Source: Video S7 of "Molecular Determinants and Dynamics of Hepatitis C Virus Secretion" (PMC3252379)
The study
The authors combine an RNAi analysis of host membrane-trafficking genes with live imaging of the hepatitis C virus (HCV) core protein in Huh-7.5 human hepatoma cells, to study how the virus leaves the cell.

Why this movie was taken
It is one of a set imaging viral core together with different host markers. Huh-7.5 cells were electroporated with RNA of an infectious HCV carrying a tetracysteine tag in core (TC-core), transfected at 48 h with ApoE-GFP (apolipoprotein E, a component of VLDL secretion), and stained with ReAsH and imaged live at 72 h. Red is ReAsH-labelled TC-core; green is ApoE-GFP; overlap looks yellow to orange. Single merged panel, a small crop (73 x 53 pixels) of a larger cell, spinning disk confocal, 100x objective, 37°C. Red and green exposures (200 ms each) were taken in sequence every 2 s. The biarsenical dye bleaches quickly. No clock or scale bar is visible in the frames supplied; pixel size and playback speed are not stated for this file.

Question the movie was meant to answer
How do TC-core puncta behave over time, and what is their spatial relation to ApoE-GFP in living cells?

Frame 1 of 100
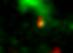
This hepatoma cell is producing HCV while it also runs the lipoprotein-secretion pathway the virus is thought to borrow. From other work, core coats lipid droplets, is passed to nearby ER membranes where particles assemble and bud into the lumen, and the particles then leave through the secretory pathway. ApoE enters the ER lumen, joins lipoproteins in the Golgi and accumulates in late endosomes (PMC10411793). It supports formation of infectious HCV, redundantly with ApoB in Huh7 knockout cells (PMC4263759), although one study separates HCV release from VLDL secretion (PMC4984645). TC-core therefore reports core protein, whether on droplets, at assembly sites or in particles, and ApoE-GFP reports the possible lipoprotein partner. The movie asks whether the two stay together over time, and especially whether they move together, which would be stronger evidence of shared cargo than a single overlap.

At the start, one core punctum carries ApoE signal, strongest on one flank. A dimmer core extension, or a second core spot too close to resolve, reaches toward a large ApoE-rich compartment beside it. That compartment is possibly Golgi, clustered ER or endosomes, but no organelle marker identifies it. Another core structure farther away shows little ApoE, so core exists in at least two states here. Fainter ApoE patches lie elsewhere. The offset within the punctum could mean adjoining membranes, or movement between the sequential exposures.

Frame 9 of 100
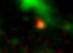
The core punctum holding ApoE stays tethered or confined beside the ApoE-rich compartment: through eight frames, about 16 s if each frame is one 2 s cycle, it barely moves while both signals persist together. Lasting overlap makes a chance crossing of two moving carriers less likely, but a stationary pair cannot show shared cargo. It could equally be core on a lipid droplet or at an ER assembly site pressed against ApoE-containing membrane.

Only at the end does the core signal change shape, when the extension toward the compartment collapses and core bulges on the flank away from ApoE. Core-bearing membrane may be pivoting or pulling in, probably by local jostling or the start of a motor-driven tug; one frame cannot decide.

The second, ApoE-poor core structure shifts slightly, then dims sharply over the last few frames. Because the main punctum stays bright, bleaching alone is a poor explanation; it has probably left the focal plane or the crop.

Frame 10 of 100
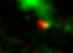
The core punctum and its ApoE signal now shift together, by less than the punctum's own width, along the edge of the ApoE-rich compartment and away from its brightest part. The compartment itself hardly moves, so this is not drift of the whole cell. Movement of both signals in the same direction is the first hint here of physical linkage, and it favours the start of a tug over simple pivoting in place.

ApoE leads and core trails, with core drawn out along the same axis and an ApoE-only fringe at the front. If core was exposed before ApoE, a structure carrying both would show this offset simply because it moved between exposures. Alternatively, ApoE-bearing membrane may be pulling on core still held behind, or beginning to separate from it. A motor on microtubules could supply the force, but a single step cannot distinguish that from local jostling.

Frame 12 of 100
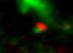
The ApoE partner changes sides on the core punctum without leaving it, and core appears to follow it one frame behind. Within one frame interval, about 2 s if each frame is one cycle, ApoE goes from the leading end to the opposite, lower flank, facing away from the large compartment. Core's leading end meanwhile reaches the place ApoE has just left. In the next interval core turns and moves toward ApoE's new side by more than half its own width, while ApoE moves on by a similar amount, so the two still meet only along a narrow border.

One carrier that darts forward and doubles back could look like this if much of each movement fell between the core and ApoE exposures. An ApoE-bearing vesicle or tubule towing core, or swivelling around it, would also fit. A second ApoE carrier could have arrived as the first left. Core is drawn out throughout and could be two spots too close to resolve, one of them holding back. Adjacency has survived the exchange of sides, but a shared particle remains unproven.

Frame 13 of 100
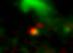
Most of the core signal has now moved to where ApoE was waiting and slightly past it, leaving a weak core patch near its old site. In one interval core steps about one and a half times its own width away from the large compartment, while ApoE moves about half a width the same way, so a narrow border becomes broad overlap. Core has again followed ApoE's direction.

One structure carrying both proteins would look like this if it jumped between the core and ApoE exposures in the previous frame. Equally, a separate core carrier could have been drawn onto a slower ApoE-bearing membrane. Core's brightest part now lies beyond ApoE, so no constant exposure lag explains every offset.

The weak patch is about as bright as the core extension seen beside the punctum at the start. It is therefore probably the same second core structure, present all along and now resolved because the brighter, ApoE-bearing core has moved off. Part of a single core pool staying anchored, perhaps on a lipid droplet or ER, is also possible, as is, less interestingly, residual signal from the previous frame.

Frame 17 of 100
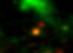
The structure carrying both core and ApoE has paused after its step. Over four intervals, about 8 s if each frame is one cycle, it wanders by less than its own width and makes no directed run. ApoE stays with it throughout. The two signals are never offset by more than about a third of the punctum's width, and in the latest frame they almost fully overlap. Such a small, fluctuating offset fits one small structure jittering between the sequential exposures, or two bodies held closely together. It argues against steady separation, but cannot establish a shared particle.

The weak core patch persists at steady brightness as a compact, ApoE-poor spot, so it was not residual signal from an earlier frame. It is a real second core pool, more likely a neighbour unmasked by the step than a piece just left behind. Core on a lipid droplet or at an ER site could behave this way, but neither is marked. Two core structures so close together, only one with strong ApoE, suggest that ApoE association is selective.

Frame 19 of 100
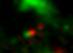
The ApoE partner makes a fast hop past the core punctum, ending the pause. At first the pair separates only slightly, with core protruding on the side away from the weaker core spot. Then, within one interval, ApoE jumps by more than one and a half times its own width to that same side and now leads, while core shifts about half its width the same way and the two meet along a narrow border.

This resembles the arrangement seen just before the earlier step, when core caught up with ApoE one frame later. The repeat is compatible with a single carrier setting off between a core exposure and the ApoE exposure after it, perhaps pulled by a motor. It also fits an ApoE-bearing vesicle swivelling around slower core. Core rejoining ApoE next would favour the first; core staying behind would suggest separation.

The ApoE-poor core spot barely shifts, so the hop is local to the pair and not general cytoplasmic movement.

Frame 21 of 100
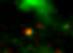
Core and ApoE come back together, the outcome I said would favour a single carrier over separation. Within one interval, core moves about half its own width toward ApoE while ApoE falls back toward core. They overlap almost completely and stay nearly still through the next frame, with only a faint core fringe on the side away from the ApoE-poor spot.

The two moved in opposite directions to meet, whereas in the earlier step both moved the same way with core going farther. The hop looks less like the start of a motor-driven run than a brief excursion and return. A small carrier jittering on a tether would do this if it moved between the two exposures. So would an ApoE vesicle swinging on a flexible contact with core. Repeated re-pairing supports a durable link, but not yet one shared particle.

The ApoE-poor core spot dims in the last frame while the pair stays bright, so it is probably shifting out of focus, though bleaching may contribute.

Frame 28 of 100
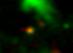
The core-ApoE pair settles back into confinement. For about 14 s, if each frame is one cycle, core and ApoE wander together by less than the punctum's width, with only small, reversing offsets. After repeated hops they have neither separated nor made a directed run, so the association looks durable. A tethered carrier, or ApoE-bearing membrane docked on core at an ER or droplet site, would both behave this way.

In the last frame, the pair edges toward the ApoE-poor core spot while a thin, nearly ApoE-free core tail appears on the opposite side. Core-bearing membrane may be stretching, or a small core structure may be passing behind; one frame cannot tell.

The ApoE-poor spot does not leave focus as I suggested; it persists and shifts slightly toward the ApoE-rich compartment. Some ApoE signal now overlaps it, probably because an arm of that compartment lies close by, so this is not yet evidence of ApoE being acquired.

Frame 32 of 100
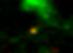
The core-ApoE pair stops wandering in place and creeps steadily toward the ApoE-poor spot's side. Core and ApoE both advance in every interval, each covering about two-thirds of the punctum's width in about 8 s, if each frame is one cycle, while the ApoE-rich compartment stays nearly still. This is slow for a motor-driven run in other systems, and could be a tether being dragged or a carrier pulled against resistance. Shared progress in one direction is better evidence of linkage than jitter about a fixed point.

The pair opens briefly on the way: core shifts to the flank facing the compartment while ApoE shifts by a similar amount away from it, and one interval later they coincide again. Since both move, neither looks like a firmly anchored body around which the other swivels. A single carrier jittering between exposures, or core and ApoE membranes in flexible contact, would both do this.

The core tail was gone in the next frame, so it was a transient stretch or a passing structure. The ApoE-poor spot fades almost to background in the last frame. Core signal in the pair also weakens relative to ApoE, so ReAsH bleaching probably contributes, alongside focal drift, and loss of core need not be inferred.

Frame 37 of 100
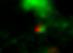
The core-ApoE pair stalls, recoils and then makes a short directed move, ApoE in front. After one more step of its slow creep the pair halts, and the ApoE-poor spot brightens again beside it, so close that core seems to stretch toward the ApoE-rich compartment. One interval later the pair jumps back, core by about its own width and ApoE by half as much, and the ApoE-poor spot stands clear. Its earlier fading was therefore largely focal. Over the next two intervals both signals reverse and advance together, skirting the compartment, by about one and a half to two punctum widths in all. The compartment's arm draws back the other way, so this is not cell drift. The ApoE-poor spot is left as only a faint fringe.

In each forward step core reaches or passes the place ApoE held one frame earlier. A single carrier imaged in core first and ApoE second would show this. But if the 200 ms exposures follow each other directly, a steadily moving carrier should show ApoE ahead by only about a tenth of its step, and here it leads by about half. The carrier may move in bursts, the exposures may be farther apart than that, or a leading ApoE membrane may be towing core. The widening gap could also be the start of separation.

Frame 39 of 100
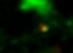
The core-ApoE pair closes up again instead of separating, and its short directed move slows to a pause. Within one interval core advances about its own width to where ApoE had been, while ApoE creeps forward only slightly. The two then overlap almost completely and barely move in the next frame. Offset while advancing and overlap on stopping are what one carrier would show if ApoE is exposed after core, so this supports a single moving structure. A leading ApoE membrane that stalls while tethered core catches up is still possible. The widening gap I flagged was therefore probably not the start of separation.

A core-rich fringe with less ApoE sits on the side toward the compartment, near where the ApoE-poor spot was last visible. It is probably that spot, now too close to resolve, or else a trailing part of the carrier. The compartment's edge reshapes over the same interval, but nothing visibly passes between it and the pair.

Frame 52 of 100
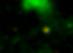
The core-ApoE pair stays parked after its short run. For about 26 s, if each frame is one cycle, it drifts by less than its own width, slightly farther from the compartment, and the two signals overlap almost completely apart from a brief core offset midway. Close overlap during this long pause fits the single-carrier reading, although core docked against ApoE membrane would also hold still. Whatever drove the run has probably disengaged, leaving the structure tethered or trapped.

The ApoE-poor core fringe first stretches toward the compartment, then becomes a faint, partly separate spot and disappears. That favours a neighbouring core structure over a trailing part of the carrier. Its loss, and the pair's generally weaker core signal, probably reflect bleaching and focus.

Late on, a core spot appears across the cytoplasm against a patch of ApoE-bearing membrane that was already there. In the next interval core lies about two punctum widths farther on, leaving the patch behind. In the last frame it is about half a width beyond that, now overlapping a faint ApoE dot that had appeared just ahead of it one frame earlier. This is probably a second core structure arriving fast, with ApoE again ahead of core, though signals this faint could be unrelated structures passing through focus.

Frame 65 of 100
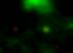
The core-ApoE pair stays parked for about another 26 s, if each frame is one cycle, wandering by less than its own width with no sign of a new run. ApoE and core overlap almost fully throughout; ApoE often looks slightly displaced to the flank away from the faint core spot across the cytoplasm, but by no more than about a fifth of the punctum's width. So small an offset could be channel registration or compression and says nothing about separate domains. Parked core and ApoE coincide, whereas their large offsets came during movement, which fits one carrier or two tightly joined ones. Core weakens relative to ApoE, as expected if ReAsH bleaches, so loss of core need not be inferred.

The core spot that arrived across the cytoplasm has stopped there. It flickers but holds its place, with weak ApoE signal in most frames. That site was empty before the spot arrived, so this looks like a second core structure, probably with ApoE, that travelled and then parked, although it is near the detection limit. Fast arrival followed by a stop repeats what the main pair did.

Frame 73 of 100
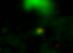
The core-ApoE pair breaks its long pause with a sudden step, both signals travelling together. It first stays parked for about 14 s, if each frame is one cycle, with core and ApoE almost fully overlapping. In the last interval, core and ApoE both jump a little more than the punctum's width toward the faint spot's side, while the ApoE-rich compartment stays put. They overlapped before the jump and overlap after it, with only a slight core fringe trailing, so here the whole step fell between one pair of exposures and the next. Two unlinked structures would be unlikely to make the same jump in the same interval, so this is among the clearest evidence of physical linkage.

A motor re-engaging or a tether letting go could produce the step; one jump cannot tell.

The faint core spot also leaves its parking place. It first slips by about half a punctum width, then over the last two intervals moves more than two widths the same way as the pair, starting one frame earlier. Shared tracks or local cytoplasmic flow are possible, though at this brightness it may not be the same structure throughout.

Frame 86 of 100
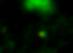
The core-ApoE pair does not turn its sudden step into a run; it recaptures and drifts slowly. Core first shifts by about a quarter of the punctum's width to the flank facing the faint spot across the cytoplasm while ApoE sits opposite, reversing the trailing fringe, so the structure probably recoiled or swivelled. The two then overlap almost completely while creeping away from the ApoE-rich compartment by about half the punctum's width over about 18 s, if each frame is one cycle. That slow drift suggests a loosened or flexible tether more than sustained motor transport.

At the end, the pair shifts slightly away from the faint spot, with ApoE marginally ahead. The compartment's edge also moves a little that way, so shared local motion could contribute.

The faint spot has parked again after its move and stays put, with ApoE signal now more evident than core. Two structures that each hop and then hold suggest that stop-and-go movement is not peculiar to the main pair. Core keeps fading relative to ApoE, consistent with ReAsH bleaching.

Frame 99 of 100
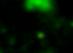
The core-ApoE pair stays caught, and the small shift at the end of my last note does not become a run. Over about 26 s, if each frame is one cycle, it creeps by less than its own width, slightly farther from the ApoE-rich compartment and back toward the faint spot's side. This fits a structure held on a flexible tether rather than one being carried by a motor. Core nearly vanishes beneath ApoE for one frame midway and then returns in place, so that dip was a focus or signal fluctuation on top of ReAsH bleaching, not release of core. ApoE lies marginally to the compartment-facing side, usually by about a tenth of the punctum's width, so the two still largely overlap.

The faint spot across the cytoplasm holds its place, but its core signal is now barely detectable beside weak ApoE. An ApoE spot with little visible core comes back at the far edge, where a similar one sat for much of the movie, and lingers. Not all ApoE therefore carries detectable core, though core this late would be hard to see after bleaching.

The record so far shows a durable pair that moved together repeatedly. That supports physical linkage, but neither a shared virus particle nor secretion is shown.

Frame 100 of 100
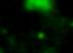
The core-ApoE pair holds its place in this last interval, so the hepatoma cell is still retaining the structure rather than transporting it. Core and ApoE overlap almost completely, and their positions change by less than the usual frame-to-frame wander, so nothing new can be read into the pair's internal arrangement. One small structure on a tether, or two bodies in close contact, would both look like this.

The faint spot across the cytoplasm shows a trace of core again beside weak ApoE, so its near-disappearance was probably partly signal fluctuation at the detection limit, on top of bleaching. The ApoE spot at the far edge also stays, still without clear core.

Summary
HCV core gathers on lipid droplets and at nearby ER assembly sites. From other work, new particles then leave through the secretory pathway in association with ApoE, a lipoprotein component. Here one core punctum carried ApoE throughout the movie, about 198 s if each frame is one 2 s cycle.

It began beside a large ApoE-rich compartment, possibly Golgi, ER or endosomes, with a second, ApoE-poor core spot pressed against it. It stayed confined until about 16 s, then moved off in steps (18–24 s), which separated it from that spot. After jittering, it crept slowly in one direction (about 46–66 s), recoiled, and made a short directed move of up to two widths and more (68–76 s), skirting the compartment. A pause of over a minute, a sudden step at 144 s and slow drift followed.

The structure therefore alternated between holding and brief transport, probably motor-driven, and finished about two punctum widths from its start. Core fell to about a quarter of its brightness while ApoE hardly changed, probably largely through ReAsH bleaching; core puncta fade similarly in the paper's nocodazole movie (Video S6).

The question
The movie answers partly. This core punctum was mostly confined, with occasional steps, one slow creep and one short run. ApoE overlapped or adjoined it throughout (frames 1, 13, 32, 65 and 100), and both signals travelled together in frames 10, 24–33, 35–39 and 73 while the compartment hardly moved or shifted differently. In frame 73 both made the same jump with little offset before or after. Repeated co-movement makes chance overlap unlikely and supports physical linkage.

Not all core behaved this way: ApoE-poor core appears in frames 1 and 13. A fainter core spot, probably with ApoE, arrived across the cytoplasm in frames 50–52, parked, and moved again in frames 72–73. Sequential exposures and limited resolution cannot separate one shared carrier from closely joined membranes. One clear pair in a small crop gives no frequency, and the movie shows neither an infectious particle nor secretion.

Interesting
1. Stop-and-go motion: long pauses broken by jumps within one interval could reflect motors engaging intermittently or tethers releasing. The pattern is clear; the mechanism is a guess. Microtubule transport is plausible: core puncta travel along microtubules and slow in nocodazole (PMC3197604), and most puncta tracked in Video S6 barely step, though its frame interval is not given. Faster imaging of core and ApoE with labelled microtubules, with and without nocodazole, would test it for this pair.

2. Two core states: ApoE-poor core lay close to the ApoE-positive punctum from the start and was resolved by frame 13, and other core elsewhere had little ApoE. These could be droplet or assembly-site core versus core in a later carrier. I am moderately sure that ApoE content differs, but unsure what each state is. Lipid-droplet, ER and envelope-protein markers in the same cell would help, as would an assembly-defective virus.

3. ApoE ahead of core: the large offsets came around movement, and in most big steps ApoE already lay in the direction core moved next (frames 11–12, 19, 35–37). Parked, the two coincided to within about a tenth of a width (frames 53–65), too little to argue for separate domains. Exposure lag on one carrier is the simplest reading. But ApoE often led by about half a step, more than back-to-back 200 ms exposures should give during steady movement, so burst-like motion, a longer real delay or an ApoE membrane towing core remain open. My confidence is low. Simultaneous two-camera imaging with bead registration, or reversed exposure order, would separate these, and correlative electron microscopy could show whether one membrane encloses both.

